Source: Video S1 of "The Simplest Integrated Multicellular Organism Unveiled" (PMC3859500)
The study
The authors grow T. socialis in synchronous light-dark cultures and use light, immunofluorescence and electron microscopy to examine its cell structure and how daughter colonies form. They compare it with the unicellular Chlamydomonas reinhardtii and the 16-celled Gonium pectorale, to ask which features of multicellular volvocine algae it has.

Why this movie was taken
It introduces the living organism by recording a vegetative colony of strain NIES-571 swimming. A vegetative colony consists of four Chlamydomonas-like flagellated cells held together by their extracellular matrices. No genetic change, drug treatment or fluorescent marker is mentioned for this movie. It is a single panel, with the subject bright on a dark background; the paper does not state the illumination method, so the colours should not be read as labels. Scale bar 20 µm. There are 463 frames; no clock is visible in the supplied frames, and the frame interval and playback speed are not stated.

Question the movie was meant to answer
How does a vegetative colony move, and how is it oriented while it moves?

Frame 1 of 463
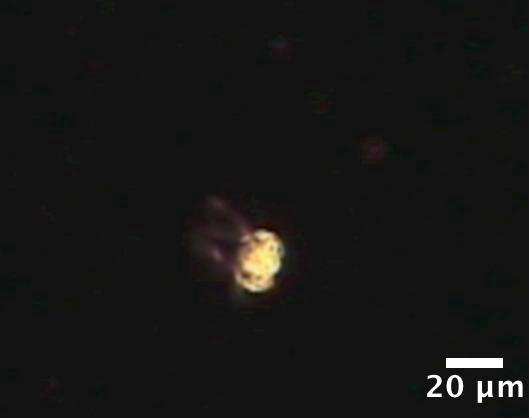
A *Tetrabaena socialis* colony is a small swimming machine: four *Chlamydomonas*-like cells held together by their extracellular matrices, each normally carrying two flagella and a large chloroplast. Dynein motors slide the microtubules inside each flagellum to bend it, and the bending pushes on water so viscous at this scale that the colony stops almost as soon as beating stops. A lone *Chlamydomonas* swims flagella-first with a breaststroke and spins about its axis. Four joined cells face a harder problem, because eight flagella pull on one body and their forces cancel unless cell position and beat direction are arranged around the colony. The movie asks whether this colony moves as one individual, which end leads, and whether it rotates.

Here the colony is intact and compact, about 16 by 22 µm, with rounded lobes that are probably overlapping cells seen obliquely; four cannot be counted. Its bodies scatter light strongly, probably from the chloroplasts and granules. Faint, blurred strands reach roughly 20 µm from one side only, most likely flagella, which would mark that side as the anterior. Their blur fits active beating, but one still frame cannot establish beating, swimming direction or rotation.

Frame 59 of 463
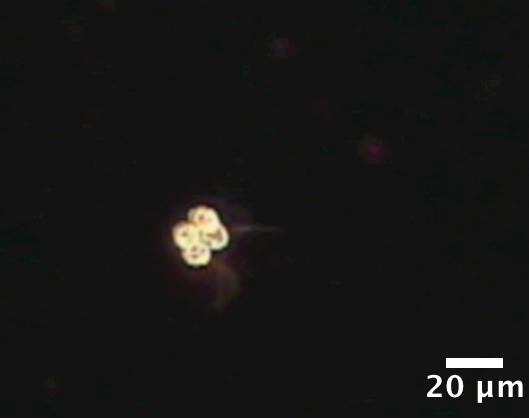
The colony swims and turns as one rigid body, so the matrix joining its cells must be transmitting all the flagellar forces to a single unit. It now shows a broad face with four separate cells, each about 8 µm across, in a flat rhomboid; this settles the count left open earlier.

The colony follows a curved path of roughly 50 µm. Meanwhile its flagellar side swings steadily through about half a turn, mostly facing the inside of the curve, so the flagella do not simply point along the visible path. Unequal pull among the flagella could bend the track this way, as could a helical path seen nearly along its axis, with forward travel hidden in depth. Passive drift explains the coupled turning poorly.

The flagella change shape and spread throughout, which supports active beating. The colony also tilts from a two-lobed side view to this face view, so it reorients in three dimensions; regular rotation about its own axis is not yet shown.

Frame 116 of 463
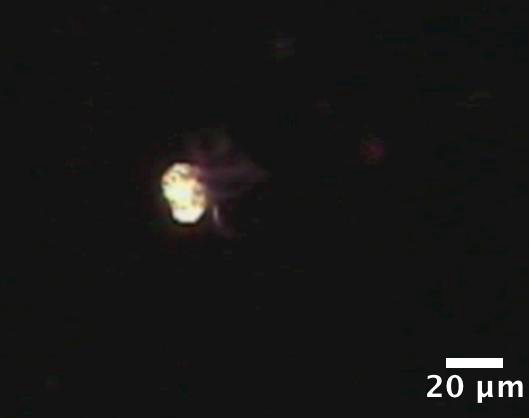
The colony swims flagella-first for at least part of its course, while something keeps turning it. It traces a small open loop, a path of roughly 55 µm, and its flagellar side swings through about four-fifths of a turn in the same sense as the path, mostly facing ahead or into the loop. In the clearest side view, two bowed flagella extend from the anterior, and the colony then moves to that side. This refines my earlier note: the flagella do lead, though often angled inward from the visible path.

Visible travel is about twice as fast late, in side or oblique view, as when the four-cell face was showing. Travel along the anterior–posterior axis would do this, because a face view hides it in depth; stronger beating is an alternative.

Continued turning in one sense suggests a persistent imbalance among the flagella, or a tight helix seen in projection. While the face is open, the four cells turn together by roughly 125°, in the same sense as the flagellar side and no further than it. Steering of one rigid body is therefore enough to explain this turn, and spin about the colony's own axis is still not shown.

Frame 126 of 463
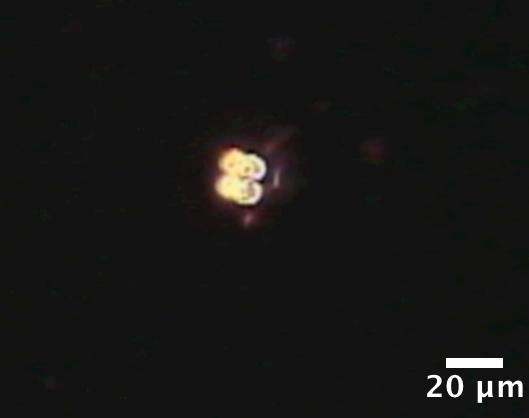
The colony now swims clearly flagella-first, giving the strongest evidence so far that this side is the functional anterior. It travels about 20 µm on a nearly straight course toward its flagella, which stay in front throughout. In side view, two overlapping pairs of cells lie parallel, narrowing toward the flagella, so the matrix holds their anterior ends facing the same way and their pulls add up.

The flagella alternate between reaching forward and sweeping out to the sides, which fits a breaststroke-like beat as in *Chlamydomonas*, though the frames are probably too sparse to follow each stroke.

The turning nearly stops here, so a constant flagellar imbalance in one plane is less likely; a three-dimensional or intermittently steered path fits better. At the end, four cells quickly come into view while the visible flagella look shorter. The colony has probably tilted its axis out of the image plane, since rolling about that axis alone would not expose its face. Regular rotation remains unproven.

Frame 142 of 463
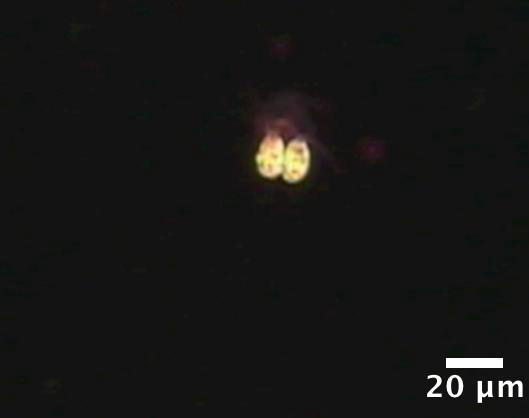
The colony tilts back into side view, then steers through a curve in the opposite sense to its earlier loop, with its flagella turning toward the new heading before the path does. It barely advances during the first few frames, while the four-cell face gives way to two overlapping pairs. It then travels about 16 µm at a fairly even pace as its flagellar side swings through roughly 70°. By the end its axis points inside the curve, ahead of its direction of travel. At this scale there is no coasting, so the turn needs unequal thrust across the colony, probably stronger pull by flagella on the outer side.

From about frame 133 two bodies, each about 9 by 15 µm, stay side by side with the groove between them in place; the other two are probably hidden behind. The colony is therefore turning without rolling about its own axis, which keeps the same cells on the outer side and makes a projected helix with spin unlikely.

A long flagellum reaches sideways at frames 138 and 141 and has swept back one frame later each time, a rhythm of about three frames that fits a breaststroke, although faster beating could be undersampled. The change in turning sense argues against one fixed imbalance: the colony has probably turned over, or its flagellar balance has changed.

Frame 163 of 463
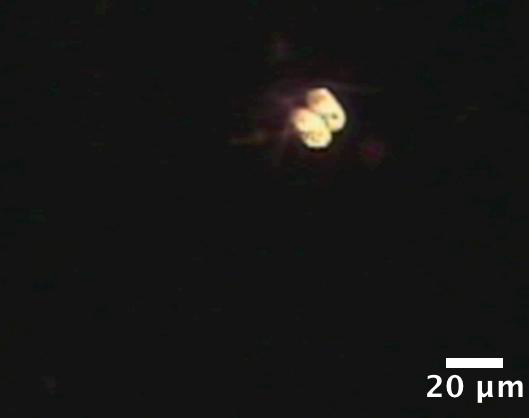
The colony swims on flagella-first, then veers again in the same sense as its last curve, so a short, straighter run was followed by renewed steering. It covers about 20 µm. For roughly the first half its axis rotates only slowly, and its flagella reach ahead in a blurred cloud. Then the line joining the two cell bodies swings by some 40°, and the flagellar side by at least as much, as expected of cells locked in one matrix. The path bends the same way but lags, so the axis again ends inside the curve, ahead of the heading.

A sideways flagellar reach recurs near frames 144–145, 148 and 151, continuing the rhythm of about three frames, so strokes can be followed coarsely here. Late in the turn, long flagella extend some 20 µm and look sharper on the inner side. Slower or weaker beating there would let the outer pull rotate the colony, but they may simply be caught in a similar stroke phase.

The same two bodies stay side by side through the turn, their groove in place, so the colony steers without rolling. A fixed imbalance can then keep pulling the same way. At the end each body shows two lobes, so the hidden cells are probably re-emerging through a small tilt.

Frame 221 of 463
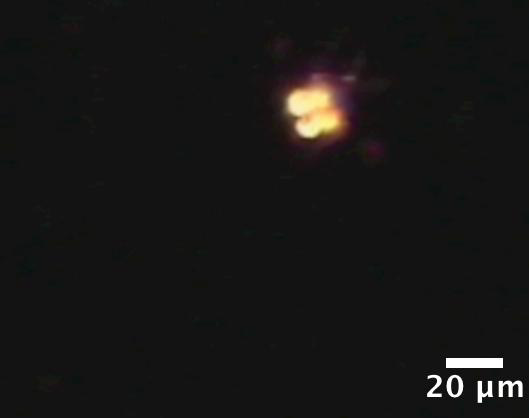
The colony now appears to spin about its anterior–posterior axis, the best evidence yet for the rotation earlier notes left open. It first tilts almost end-on, exposing all four cells. The rhomboid then turns in one overall sense by roughly 70° between frames 173 and 211, slowly and unevenly, and by a further 45° or so as the face tilts again by frame 221. The cells keep their arrangement, so the matrix carries the torque to the whole body. Neighbouring frames differ by at most about 20°, well short of the 45° at which four look-alike cells could be confused, so the total is fairly secure.

The body also rocks back by several degrees about every three frames as it turns, probably flagellar strokes passed to the joined cells. Flagella radiate from several sides. An obliquely slanted beat, as in the outer cells of Gonium [PMC7616084], would give both pull and spin.

While end-on, the colony travels little in the image plane; its growing blur suggests some movement in depth. It then returns to an oblique two-pair view with its flagella on nearly the opposite side from before, and moves about 8 µm that way. The axis has therefore swung through the viewing direction, so steering accompanies the spin.

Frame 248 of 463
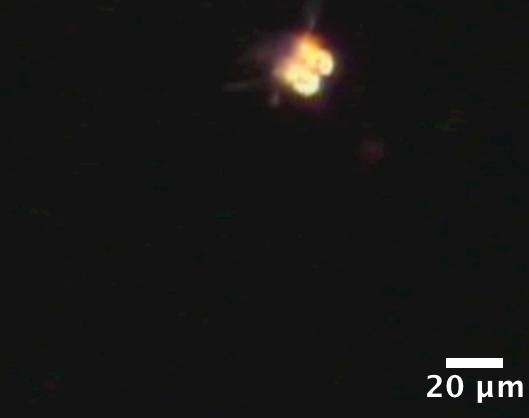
The colony steers through another curve as one rigid body. Its flagellar side swings by roughly 120°, and the four cells turn with it by about the same amount. It travels about 20 µm, and this time the path follows the flagella closely: the two stay nearly aligned until about frame 240, and afterwards the axis leads the heading by only some 10–20°. The colony is thus pulled along its own axis while unequal thrust, probably from flagella on the outer side, keeps turning that axis. The lag seen in earlier turns is much smaller here, although the spread of flagella makes the axis direction approximate.

The view also changes, from two overlapping pairs to a rosette with a small central gap, back to pairs, then briefly to four lobes before two parallel bodies. Some tilt is needed to open the rosette. Because the cells turn no further than the flagellar side, this interval does not add a clear spin like the earlier end-on one.

At the end, long flagella splay to both sides of the leading pole, reaching nearly 20 µm, as expected of an outward breaststroke phase.

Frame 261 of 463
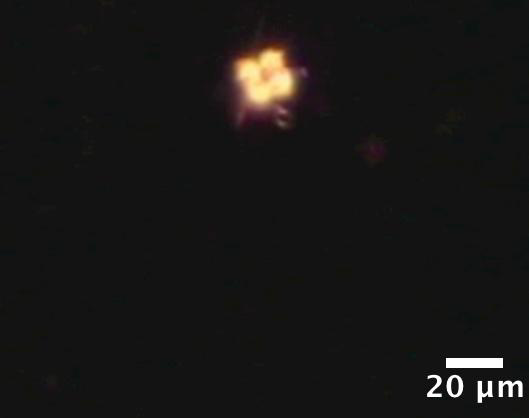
The colony swims on toward its flagellar side while its axis tilts out of the image plane, exposing all four cells. It covers about 15 µm, and the last step, into the open rhomboid with its small central gap, is among the largest. This weakens my earlier suggestion that a face view means little visible travel: the axis may still be only partly tilted, or the heading and axis may again differ.

The line through each cell pair also turns by very roughly 50–60° as the four cells keep their arrangement. The path bends by a similar amount in the same sense, and the flagellar side swings at least as far. Steering of the whole rigid body therefore explains the turn, and tilting could cause its unevenness near frame 259. Spin about the anterior–posterior axis is not shown here, unlike in the earlier end-on stretch.

The flagella first reach mainly ahead, one about 20 µm long, then emerge on several sides as short, curled segments. This is probably how flagella spread around one anterior pole look when foreshortened.

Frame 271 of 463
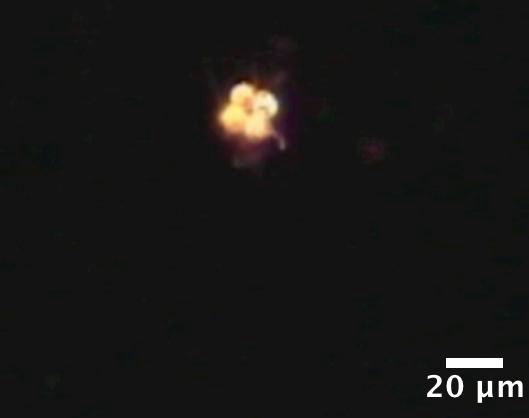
The colony keeps steering with its four-cell face exposed, then advances quickly toward its more visible flagella. All four cells stay around their small central gap, so each can be followed between frames. The rhomboid turns in one overall sense by roughly 40°, with a small backward wobble near frame 269, and the matrix keeps the cells in register. The path and the flagellar side turn in the same sense by a similar amount, so this turn may simply be the rigid body steering. Spin could contribute, but nothing here separates it from steering.

The colony hardly moves until frame 264, then travels about 12 µm in seven frames, one of its quicker stretches so far, in uneven steps. Its leading cells end less sharply focused than the trailing pair, so the axis is probably oblique, combining visible travel with hidden movement in depth.

Around frame 263, at least five flagella radiate from several sides, one nearly 20 µm long; later some look hooked or smeared, as expected of active beating. Flagella spread around one pole can pull the colony forward and, where their forces are unequal, turn it.

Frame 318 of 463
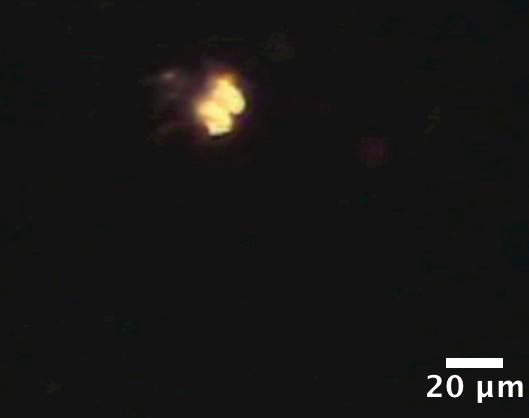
The colony reverses its visible heading by swinging its anterior–posterior axis through the viewing direction, as it did in the earlier end-on stretch. It first moves about 8 µm on its old course, nearly stalls until about frame 295, then travels roughly 16 µm almost the opposite way. Around frames 279–287, flagella radiate from several sides of an open four-cell face. They then gather on one side, and the colony moves off toward them, so the flagella-first rule holds after the turn.

The slow phase coincides with the most symmetrical flagellar spread, which supports hidden travel in depth when the axis is truly end-on; partial tilt, as around frame 261, need not hide it.

Between frames 279 and 295 the rhomboid turns in one sense by roughly 30°, consistent with further spin, although tilt may contribute. Later turning is ambiguous because the cells look alike, and the face closes into two pairs. Uneven pull around the anterior probably tips the axis, with the matrix turning all four cells together.

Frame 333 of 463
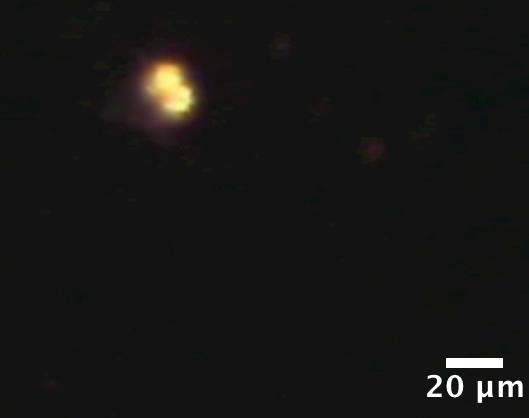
The colony swims flagella-first along the course it took after its reversal, then steers into a new curve. It covers about 19 µm, nearly pausing between frames 323 and 325 and making its quickest step at the end. The line joining the two cell pairs swings steadily in one sense by very roughly 60°. The flagella shift from ahead of the colony to one side of the heading, as expected if the matrix locks cells and flagella together. The path bends only slightly the same way, so the axis again leads the heading, as in earlier turns.

Flagella reach mainly forward at first, splay toward both flanks around frame 325, then form a blurred fan, consistent with active breaststroke-like beating. The turn probably comes from uneven pull around the anterior, but which flagella pull harder cannot be seen.

The four lobes merge into two smooth bodies by frame 328, probably through a small tilt or roll; no clear axial spin is visible. Cells and flagella then blur together, suggesting the colony is also moving in depth, so its true path is longer than it appears.

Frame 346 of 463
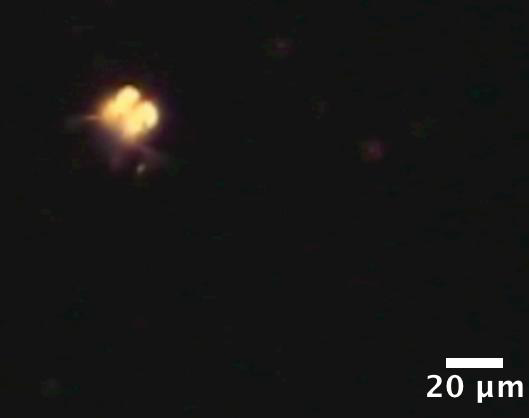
The colony carries its curve further: path and flagellar side both keep turning in the same sense, each by some 60°, and the axis still leads the heading by very roughly 20–30°. The two therefore turn together with a steady lead, as expected if unequal pull keeps rotating the matrix-bound body while thrust bends the path after it. After almost no progress until frame 335, the colony travels about 17 µm net, first straight on, then veering toward its flagella. The quickest travel, near frames 342–344, comes as the four-cell face opens, which again shows that partial tilt need not hide travel.

The flagella reach forward as a few long, fairly straight strands, up to nearly 20 µm and splayed apart around frame 342. By frame 344 they emerge on several sides, though mostly ahead. Together with trailing cells that look sharper than leading ones, this fits one anterior cluster seen obliquely.

The two bodies resolve into four lobes, then two parallel pairs, while the line of the cells turns by about as much as the path. A tilt during steering explains this, so it adds no clear evidence of spin.

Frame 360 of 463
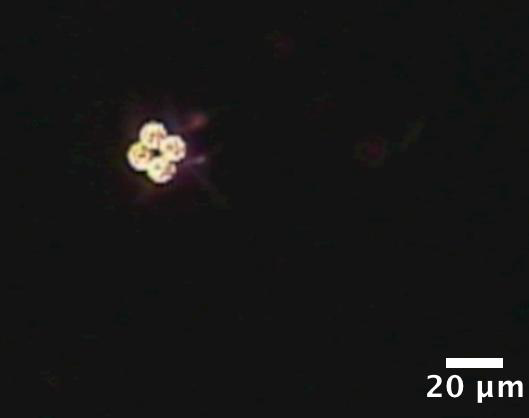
The colony steers through rather more than a right angle as one rigid body, and the axis again leads the path. Its flagellar side is close to the new heading by about frame 353, while the body still travels some 20° behind it. Progress slows through the bend (frames 351–355), then picks up toward the flagella, for about 23 µm of curved path in all.

The four-cell rhomboid turns in the same sense by very roughly 100°, mostly before frame 356. Because the flagellar side turns by a similar amount, steering alone could explain this; only turning relative to the flagella would show axial spin at an oblique angle.

The trailing cells look sharp first, then all four, with the central gap opening. The face has probably tilted to lie nearly level in focus. Flagella still gather mainly ahead and change shape, so uneven pull around the anterior probably drives the turn.

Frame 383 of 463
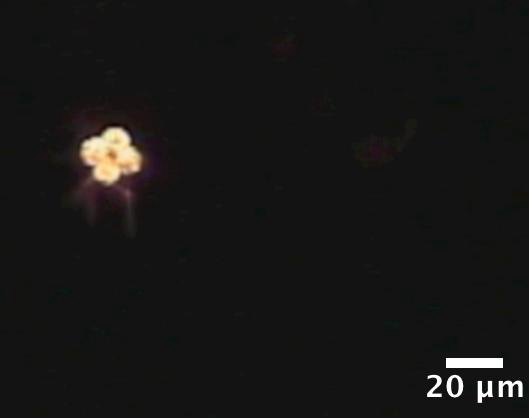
The colony reverses its visible heading while spinning, and this stretch gives the strongest evidence so far for rotation about its anterior–posterior axis. All four cells stay exposed around their gap as the rhomboid turns in one sense by about 145°, in even steps of roughly 20–30°. Flagella radiate from several sides for much of this time, so the view is probably nearly end-on. The flagellar side swings much further, through very roughly three-quarters of a turn, so in-plane steering of a rigid body cannot explain both. That largely resolves my last caution about spin, for this interval.

The colony first moves about 7 µm on its old course, nearly stalls around frames 368–371, then travels about 20 µm almost the opposite way, toward the flagella. Its axis has probably swept around the viewing direction as it spun, as on a helical path seen near its axis. By frame 383 the flagella have gathered to one side of the heading, again leading the path, and the softened cells suggest movement in depth.

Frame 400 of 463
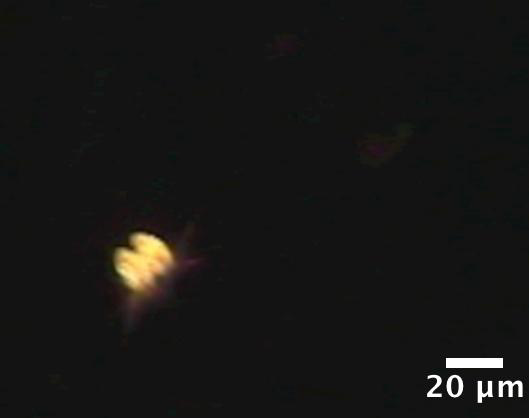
The colony now swims flagella-first in one sustained run, the longest in recent intervals. It covers about 39 µm net, at roughly twice the pace of the preceding interval, and its largest steps come between frames 391 and 394, as four lobes give way to two bodies. Once the axis lies nearer the image plane, the joined cells' pull shows as visible travel.

The four-cell face keeps turning, by about 60° up to frame 391, in the same sense and at about the same rate as in the end-on stretch just before, so the spin probably continues. The path bends by a similar amount, however, so the turn is not proof by itself. The face then tips into side view, and the groove between the two bodies shifts slightly to one side between frames 393 and 398, which fits a slow roll. Early in the run the colony's centre also jumps sideways by 2–4 µm from one frame to the next. That is too quick to be a helix with one loop per turn of the body, and probably combines stroke-by-stroke shaking with tilting.

Around frame 394, at least five flagella fan out around the leading pole, supporting a shared anterior for all the cells.

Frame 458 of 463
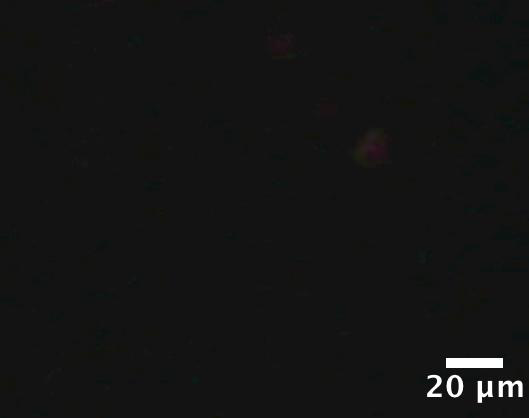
The colony swims out of the field flagella-first, in the longest and nearly straightest run of the movie. It covers about 90 µm between frames 400 and 430, its fastest visible travel, and is gone by about frame 445. Its flagellar side stays within some 10° of the heading, so nearly all the pull becomes forward travel.

The colony also rolls as it swims. Two bodies side by side (around frames 411–415) become three overlapping lobes (417–421), then two again (424–428), while the grooves between cells keep moving across the visible side in one sense. In a square of four cells, two-body views about 15 frames apart mean a quarter turn each, or one turn in very roughly 60 frames. That agrees with the 6–7° per frame seen end-on around frames 360–383. The heading wavers by about 30°, as on a shallow helix.

Rolling probably straightens the path: each cell passes through every side, so unequal pull averages out. In mouse sperm, rolling likewise turns an asymmetrical beat into straight progress, while non-rollers circle [PMC4354980]. Bulk flow is not the cause, because one faint body drifts slowly across the field at about 0.1 µm per frame, against the colony's 3 µm.

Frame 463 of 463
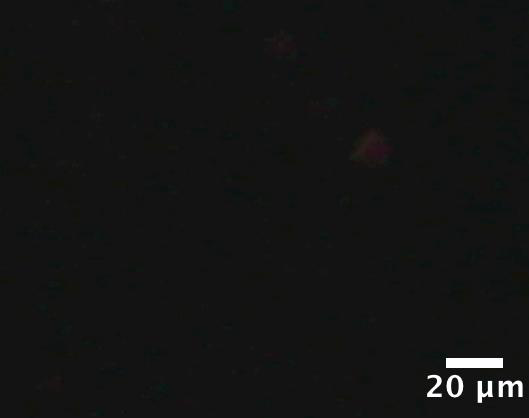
The colony does not return during these last five frames, so they add nothing on how it swims or spins. Only faint, unfocused bodies remain, and over these few frames they keep their places; their slight changes in outline are no larger than frame-to-frame flicker. Their identity is unclear, and no flagella or cell arrangement can be made out.

Bodies stuck to the glass would stay put even in moving water, so stillness alone proves little. One faint, elongated body did drift some 40 µm across the field over the whole movie, which limits any flow it followed to about 0.1 µm per frame, far too slow to carry the colony. The colony's own behaviour makes the same case: its heading repeatedly swung round to follow its flagellar side, through curves and reversals that a steady current would not produce.

The answer therefore stands: four matrix-joined cells swim as one individual, flagellar anterior first. They spin about the anterior–posterior axis in end-on views and through the long straight run, but turn without rolling in at least one earlier curve. Without a frame interval, neither swimming speed nor rotation rate can be given in seconds.

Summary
A *Tetrabaena socialis* colony swims as one body because extracellular matrix holds its four cells in register, so flagellar forces pull and turn them together. The flagella gather at a shared anterior, and in side view their sideways reach recurs about every three frames (136–151). The whole colony jolts and rocks at a similar rhythm, probably stroke by stroke. Between frames 1 and about 116 the colony traces curves and a loop in one sense. After a short straight run (116–126) it turns mostly in the opposite sense, and at frames 133–163 it does so without rolling. More end-on views expose the four-cell rhomboid, which turns by roughly 70° (frames 173–211) and 145° (360–383). The visible heading reverses around frames 279–318 and 360–383, as the axis probably sweeps through the viewing direction; the flagella still lead afterwards, so this is not backward swimming. From frame 383 the colony makes a sustained run, rolling as it goes, and leaves the field by about frame 445. Unequal or slanted flagellar pull probably causes both steering and spin.

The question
The colony swims with its flagellar side leading and its cell bodies trailing, and it rotates about its anterior–posterior axis for part of the time. Orientation is clear: flagella lead in side view at frames 116–126 and in the long run, although in slow turns the axis can point well away from the path. Rotation is well supported twice. At frames 360–383 the rhomboid turns by about 6–7° per frame while the flagellar side turns by a different amount. At frames 400–430 the grooves between cells move steadily across the side view, a quarter turn about every 15 frames, which is nearly the same rate. Rotation is not constant: at frames 133–163 two bodies and their groove stay in place while the axis turns. In other oblique views, steering and spin cannot be separated. Speed and rotation rate in seconds cannot be given without the frame interval.

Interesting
1. The axis and heading agree best when the colony travels fastest. The median angle between them falls from about 65° in the slowest stretches to a few degrees in the final run, and in several turns the axis leads (frames 126–163, 318–360). Unequal pull may rotate the colony first, and hidden travel in depth adds to the mismatch. Confidence is moderate. Three-dimensional high-speed tracking of axis and velocity would separate these.

2. The colony curves when it does not roll and runs nearly straight when it does. Rolling may average out unequal pull, as in mouse sperm [PMC4354980]; in *Gonium*, uneven force on a spinning colony gives a helix [PMC7616084]. Confidence in the contrast is fairly high, in the cause moderate, because only one colony is shown. What starts the rolling is unknown. Light is an unlikely trigger, since strain NIES-571 showed no significant phototaxis or photoshock response [PMC8547699], but a nearby surface could suppress roll. Tracking many colonies at known depths would test this.

3. The colony's jolts, about every 3.4 frames, with about 3 µm per frame in the final run, give roughly 10 µm of travel per pulse. Published values for this strain, 137 µm/s and 16 beats per second [PMC8547699], give about 9 µm per beat, so the pulses are probably real strokes with several flagella in step. Confidence is moderate, because faster beating could be undersampled. High-speed imaging would settle this, and would also test whether flagella that seem to reach nearly 20 µm are truly longer than the roughly 10–12 µm typical of *Chlamydomonas*.

